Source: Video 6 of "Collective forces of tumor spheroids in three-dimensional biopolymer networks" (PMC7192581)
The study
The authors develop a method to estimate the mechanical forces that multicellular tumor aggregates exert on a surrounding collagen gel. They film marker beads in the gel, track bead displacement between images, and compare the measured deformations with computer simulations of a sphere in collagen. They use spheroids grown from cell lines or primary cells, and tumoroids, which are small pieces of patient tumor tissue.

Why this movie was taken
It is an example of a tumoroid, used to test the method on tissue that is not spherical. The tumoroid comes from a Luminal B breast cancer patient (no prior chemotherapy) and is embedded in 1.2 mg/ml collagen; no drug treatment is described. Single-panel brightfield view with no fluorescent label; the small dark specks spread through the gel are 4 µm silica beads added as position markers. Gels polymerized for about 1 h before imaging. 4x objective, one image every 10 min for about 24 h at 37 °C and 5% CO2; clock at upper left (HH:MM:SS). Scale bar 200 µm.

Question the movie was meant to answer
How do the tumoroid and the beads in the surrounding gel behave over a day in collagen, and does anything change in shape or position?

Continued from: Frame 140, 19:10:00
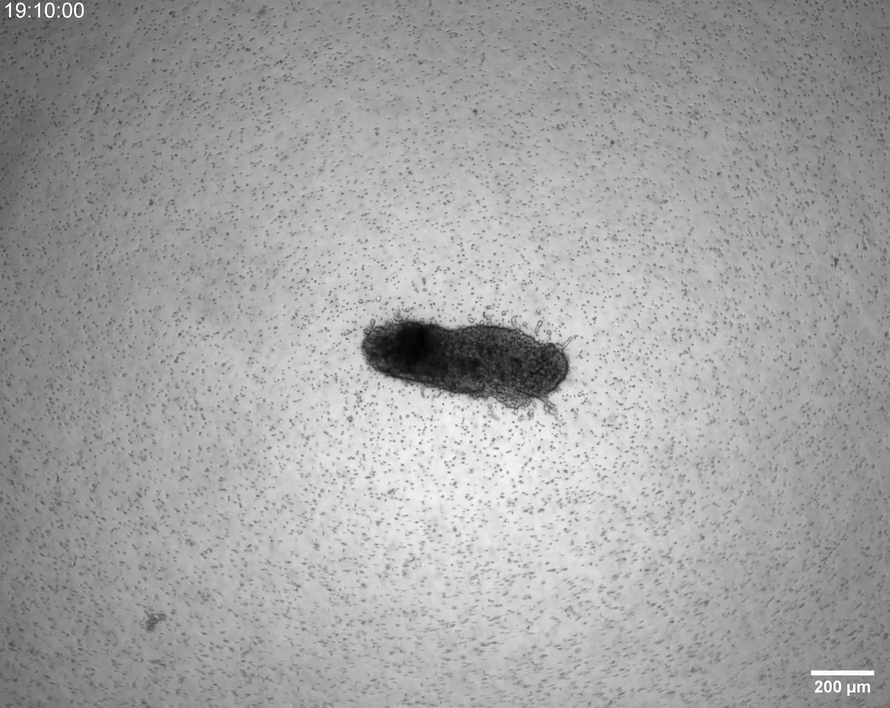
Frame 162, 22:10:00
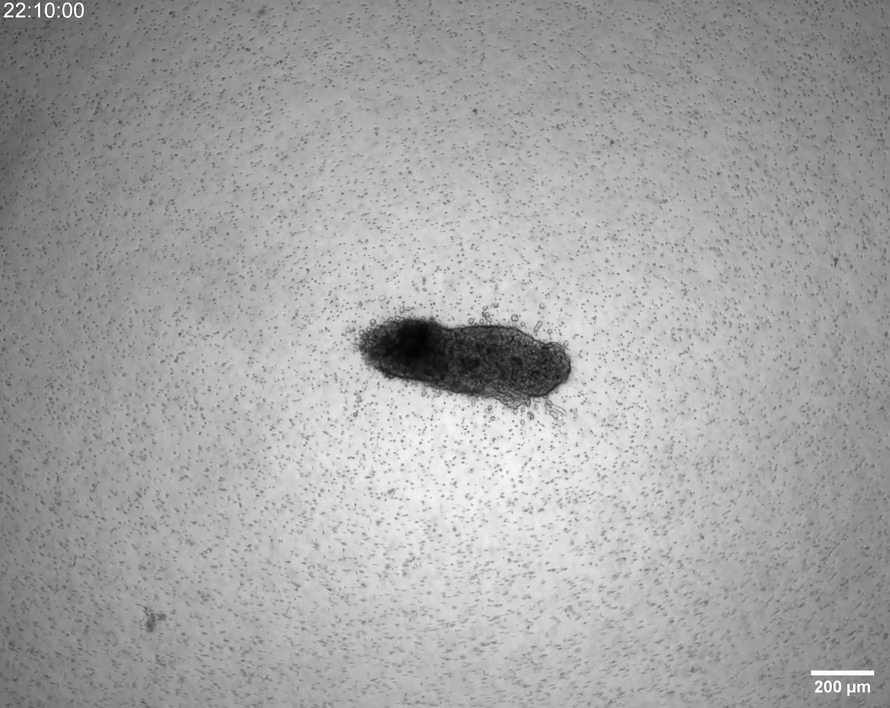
Protrusions retract and separated cells round up around a cohesive core. The long process beside the knob keeps touching its bead group until 20:00, then shortens by roughly 15 µm within ten minutes and stays short. The beads it left remain sharp, so this is probably a true loss of grip followed by actomyosin retraction. On the upper margin, a stalked cell draws in its processes and rounds up off the tissue by about 21:00. Below the lower lobe, the separated bodies also become rounder and lie clear of the edge, so detachment is now likely. Beneath the knob, by contrast, the strand resolves into two long, parallel cells still reaching outward.

The loose tip changes gradually: its defined edge turns grainy and spiky between about 20:10 and 22:10, and one thin strand then points out from its end. Distant beads also lose contrast slowly, so some of the fringe and the roughly 10 µm gain in length may come from another layer of the margin entering view.

Beads above and below keep the same separation and those off the ends gain about 2 µm, so the gel is held without much further contraction.

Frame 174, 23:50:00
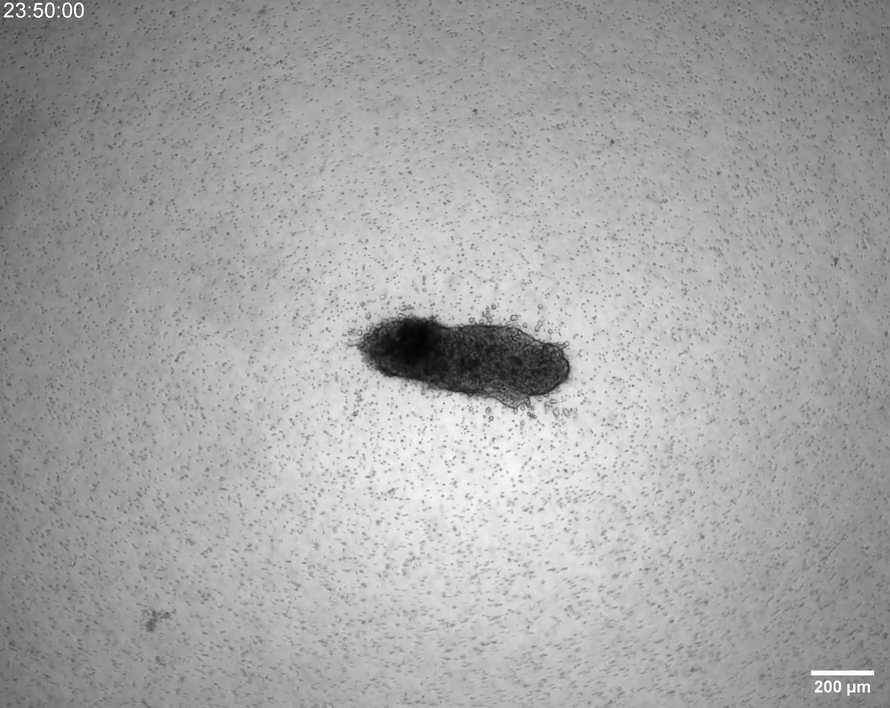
Two more cells leave the tumoroid as the day ends. The two elongated cells beneath the knob lose their links to the margin at about 22:30, then shorten into oval bodies that move outward and remain apart. They keep complete, sharp outlines while their gap widens, so detachment is more likely than a focus shift. Above the loose tip, the rounded cell on a stalk also drifts about 20 µm outward and loses its stalk by about 23:20. More than twenty small bodies now surround the tissue; whether they are tumor or stromal cells, and whether all are alive, cannot be told.

At the end of the loose tip, the thin strand persists and a second appears beside it. Beads within about 150 µm of this tip move toward it by roughly 3 µm, more than those farther out, while beads off the opposite end hold still. New protrusions there are probably pulling on the collagen, a local renewal of traction while beads above and below no longer converge.

The lower lobe keeps a smoother, paler border, as if its surface cells form a cohesive sheet. Over the day, this tumoroid first contracts its gel and then sheds cells from its surface, while its core stays whole.

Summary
The tumoroid behaves as a cohesive tissue that first pulls on its collagen and then sends single cells into it. From the start, beads on all sides converge on the tissue: those roughly 150-200 µm above and below come about 15 µm closer together by 02:50, 23 µm by 06:00 and 34 µm by 16:20, then hold there. Meanwhile the lobed margin evens out and the tissue widens, its projected area growing by roughly a fifth over the day while its length rises only about 5%, part of which may be optical. The first thin processes appear between about 05:00 and 07:10, on the upper margin and beneath the knob, and by 09:20 the loose tip carries a fringe. From about 10:30 elongated cells lose contact with the margin, move out by tens of micrometres and often round up; more than twenty small bodies surround the tissue at 23:50. Adhesion, actomyosin and integrins probably drive these steps, but no label shows them here.

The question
The movie answers the question. Beads move toward the tissue, fastest in the first hours (00:00 to 06:00), more slowly to about 13:00 and very little afterwards. The motion fades with distance, so it is a pull by the tissue and not the shared drift of several micrometres that also occurs early. Shape changes: the margin smooths from 00:00 to 07:10, processes enter the collagen by 12:30, and cells separate visibly at 12:50 to 13:20 above the knob, by 16:20 beyond the loose tip and by 23:50 beneath the knob. The tissue hardly changes position apart from drift. Bead motion gives deformation; turning it into force needs the gel's mechanics.

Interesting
Contraction comes hours before outgrowth and levels off while cells escape. A pull before invasion is also known from fibrosarcoma spheroids (PMC4791242). The collagen may have stiffened until it balances the pull, or the early pull may include tissue surface tension, as proposed for glioblastoma spheroids (PMC11069407). I am confident of the order, less of the cause. Integrin or ROCK inhibition, and laser release of the gel late in the movie, could test it.

The pull is modest: beads around a spheroid of primary Luminal B cells filmed the same way in this study come together several times farther. The tumoroid may hold fewer contractile cells, or fewer cells overall. Confidence in the difference is moderate, because it compares one example of each. Staining for keratin, fibroblast markers and phospho-myosin would help.

Late in the day, beads near the loose tip move a further 3 µm toward it as new strands appear there. Protrusions may renew traction locally. Confidence is moderate, since the shift is small. Labelled actin with three-dimensional bead tracking would test it.

Separated cells often round up after leaving. They may be pausing, dividing or dying. Confidence that cells leave is fairly high, because several can be followed outward; their fate is open. Nuclear and viability dyes would show it.

